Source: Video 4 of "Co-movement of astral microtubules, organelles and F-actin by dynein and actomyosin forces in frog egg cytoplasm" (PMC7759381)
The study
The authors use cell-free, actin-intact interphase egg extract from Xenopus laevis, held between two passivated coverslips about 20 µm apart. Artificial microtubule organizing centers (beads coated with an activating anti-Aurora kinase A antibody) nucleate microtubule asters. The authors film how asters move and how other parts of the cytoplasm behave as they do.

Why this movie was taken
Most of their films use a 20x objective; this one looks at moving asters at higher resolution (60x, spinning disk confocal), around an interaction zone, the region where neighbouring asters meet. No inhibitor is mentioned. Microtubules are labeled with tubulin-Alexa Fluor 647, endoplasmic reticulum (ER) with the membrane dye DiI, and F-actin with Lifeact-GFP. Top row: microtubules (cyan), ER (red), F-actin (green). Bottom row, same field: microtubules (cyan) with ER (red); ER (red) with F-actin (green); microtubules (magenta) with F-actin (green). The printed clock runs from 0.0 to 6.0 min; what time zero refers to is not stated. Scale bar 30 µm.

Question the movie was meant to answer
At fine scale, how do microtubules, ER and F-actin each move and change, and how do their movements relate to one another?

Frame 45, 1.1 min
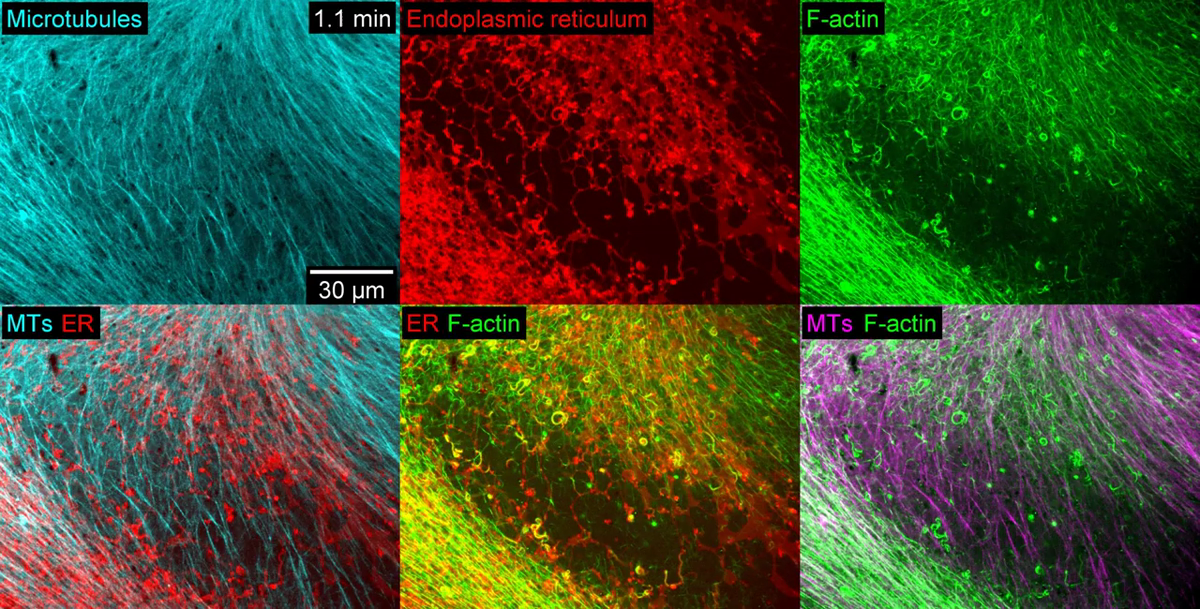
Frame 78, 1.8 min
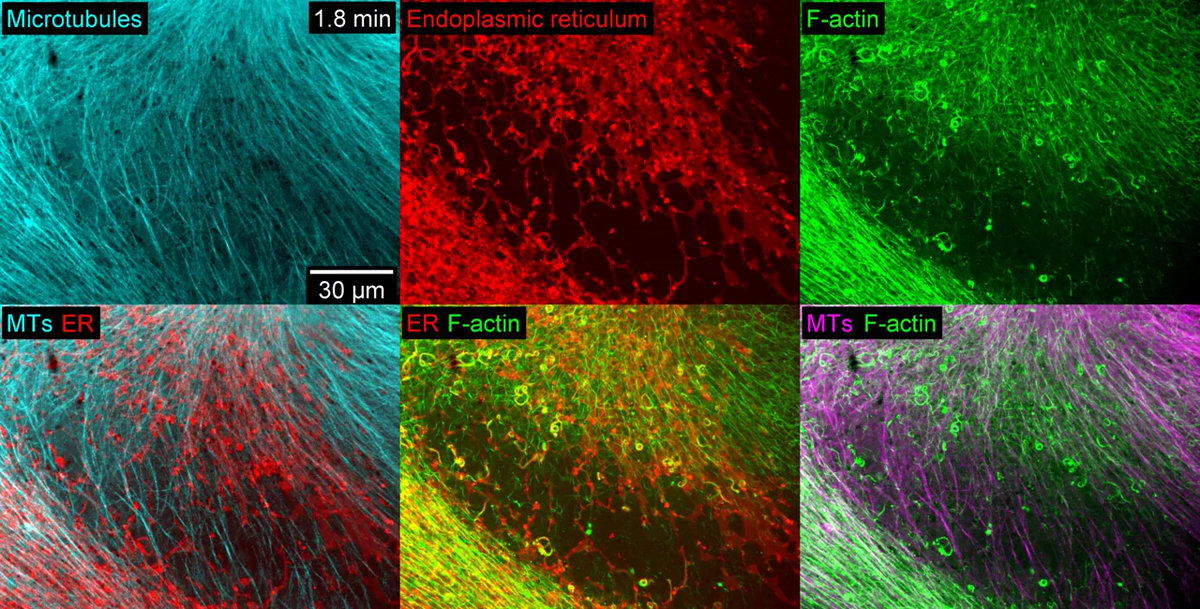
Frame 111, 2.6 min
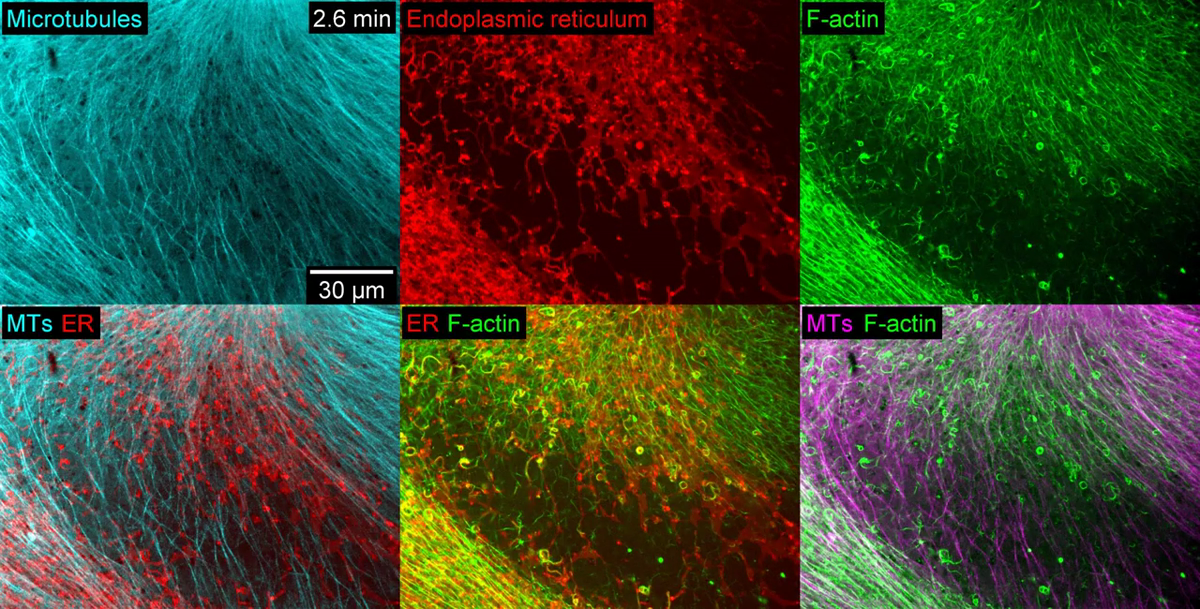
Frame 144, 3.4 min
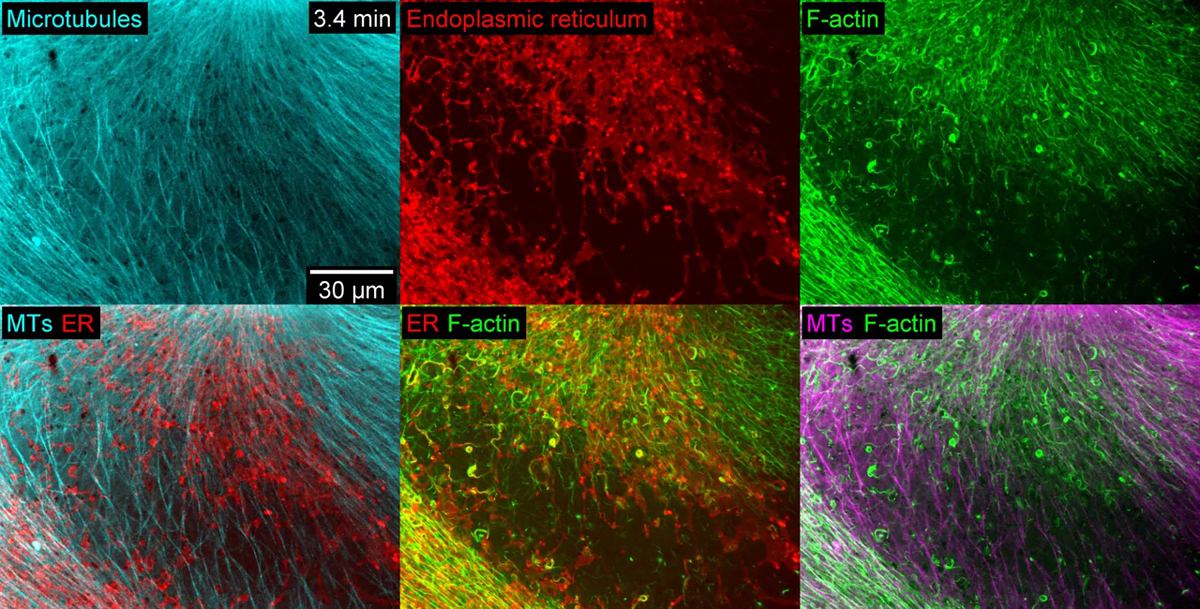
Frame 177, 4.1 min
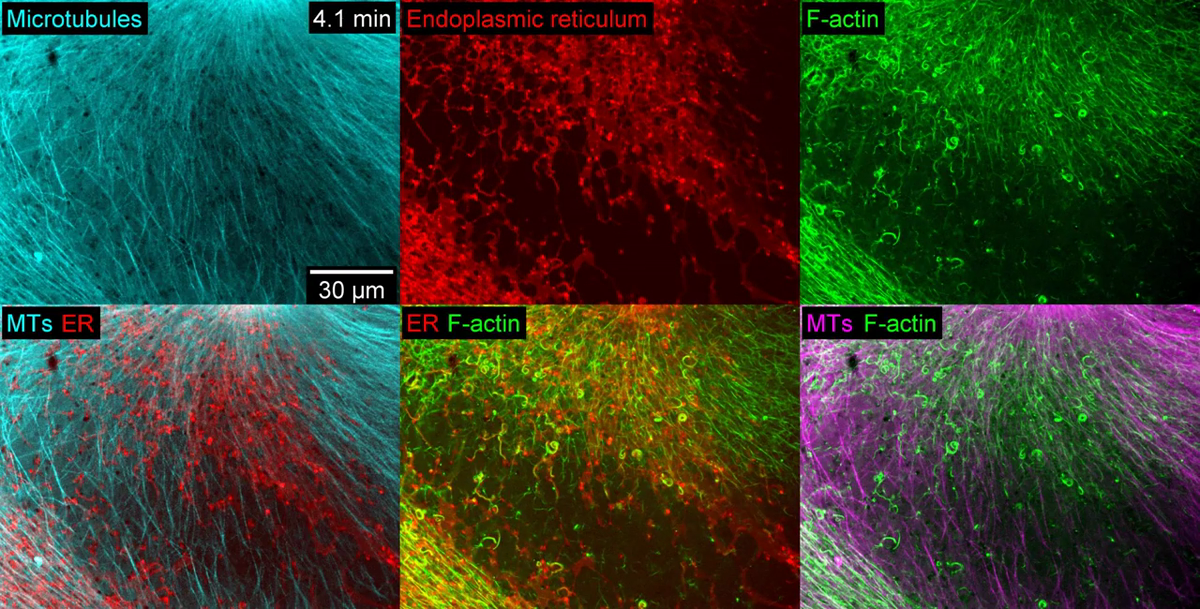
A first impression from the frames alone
A corkscrew-like actin coil forms on DiI-positive membrane and later loses its regular turns nearly in place. Seen: several regular turns appear in an actin structure that overlaps DiI, persist for roughly half a minute or more, then loosen while the local array slows. A regular coil differs from the single rings and irregular curls elsewhere. Inference: a membrane tubule may be twisted or buckled by a growing actin coat, or compressed along its length and released as flow slows. Torque from formin-driven helical filament growth is a further, speculative possibility. Handedness cannot be read from a single plane.

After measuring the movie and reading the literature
Actin-coated membrane ring briefly looks like a coil
In one spot of one film of frog egg cytoplasm, a small actin-coated loop of membrane flattens and looks like a short zigzag coil for about 15 seconds as a second bright piece moves up against it, then the pattern breaks up into a blob.

Three tests would be needed to call this a coil with a cause: 3D imaging, a single-label control for the membrane channel, and inhibitors at 60x. None can be run on this single-plane movie. The one mechanical test I could run, bulk compression, was inconsistent. What follows is one event in one movie.

At the lower left edge of the upper array there is a short coil-like object, briefer and less regular than described. The movie has 87 distinct images about 4 s apart. The object starts as an open actin ring about 2.5 µm across with a hooked tail, and DiI-stained membrane follows it. Over frames 103-112 it flattens into an S-shaped stroke with a parallel bar. At frame 115 there are four bands 1.6-2.0 µm apart in actin, with matching DiI peaks. Even spacing is measured in that one image; a zigzag is visible in five, about 17 s. By frame 127 it is a blob with a strand.

The lower bands do not grow from the ring. A second bright piece appears below at frame 103 and moves up against it. This partly meets the first reader's refutation criterion of separate neighbouring structures, although the upper S is continuous and serpentine in both channels.

Membrane overlap holds: actin and DiI correlate at 0.63-0.68, against at most 0.30 for the 95th percentile of random patches, but equally or more before and after. Red relative to green on the coil is about twice the median of other actin objects, so leakage alone is unlikely.

The stated link to flow is reversed. The array moved at about 3.5 µm/min before, was nearly still during frames 106-121, and moved again at 1-2.5 µm/min as the zigzag loosened. The pieces approach during the stall and later separate. That suits local crowding of a curled membrane, but it is inference: only ER flow showed compression excluding zero, and microtubule and actin flow did not. Tilting of a loop through the optical section, or chance alignment, remains possible. Nothing seen requires torque.

Rings and curls are common here, but I saw no second regular zigzag in the enlarged frames; my detector failed on the known coil, so this is not a count. Four enlarged frames of Video 1 show none, but it has no interaction zone.

The paper mentions only generic deformation and local compression; its figure of this movie shows the precursor ring unmarked. Coiling of actin-filled membrane tubes is published for filopodia, and intertwined actin tails for mitochondria. This is a minor, single case of a known kind.

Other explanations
1. Change of view, about 23%: a pre-existing loop or helix tilts in the optical section. For: ring first, then oblique parallel strokes. Against: the tail and second blob also translate. One plane cannot separate this from the best explanation.

2. Chance alignment of separate rings and curls, about 17% as the whole explanation. For: lower turns come from a separate piece; many rings and curls nearby; even spacing in only 1 image. Against: the upper S stroke is continuous in actin and serpentine in DiI at frame 112.

3. Torsional coiling by twist in the actin coat, about 6%. For: published in filopodia. Against: no rotation, handedness or rising turn number seen; turns appear as the pieces converge.

4. Bleed-through or display artefact, about 4%. For: no single-label control. Against: red/green ratios vary widely between actin objects; repeated file frames were removed.

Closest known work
Nearest: PMC8960877 (opened by keyword, Leijnse 2022). Same: Lifeact-labelled, membrane-wrapped actin bends, buckles and coils over seconds to minutes. Differs: filopodia and plasma-membrane tethers with actin inside the tube, 3D data, mechanism tested. Left as new: a single, brief, single-plane zigzag on internal DiI-positive membrane in egg extract.
PMC11076292 (opened by keyword): comet tails on mitochondria with 'two parallel or helically intertwined contrails' in HeLa cells. Same: helical actin at an internal organelle. Differs: motile tail, cultured cells. DiI is not ER-specific, so other organelles are not excluded here.
PMC7759381 (source, opened): generic ER/F-actin deformation and local compression, no coil.
PMC13640693 and PMC8465277 (opened by keyword): no relevant coil in passages returned.
PMC3605414 (not opened, abstract only): theory of helical bundles in filopodia.
Ten searches returned no actin-coated ER coil in egg extract; open-access titles and abstracts only.

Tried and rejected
The first line-profile axis was misplaced; its profiles and local correlations were discarded and redone. An automatic search for banded patches failed its positive control: the known coil scored 0.28 at best, while other patches, including parallel bundles and arcs, scored 0.39-0.47, so it gives no count. One-dimensional actin/DiI profile correlations were 0.69-0.82 during the zigzag, no higher than before or after (up to 0.91), so they do not single out the coil. A first, smaller-sample flow estimate was noisy between channels, and so was the second. Handedness and 3D pitch cannot be read from one plane.

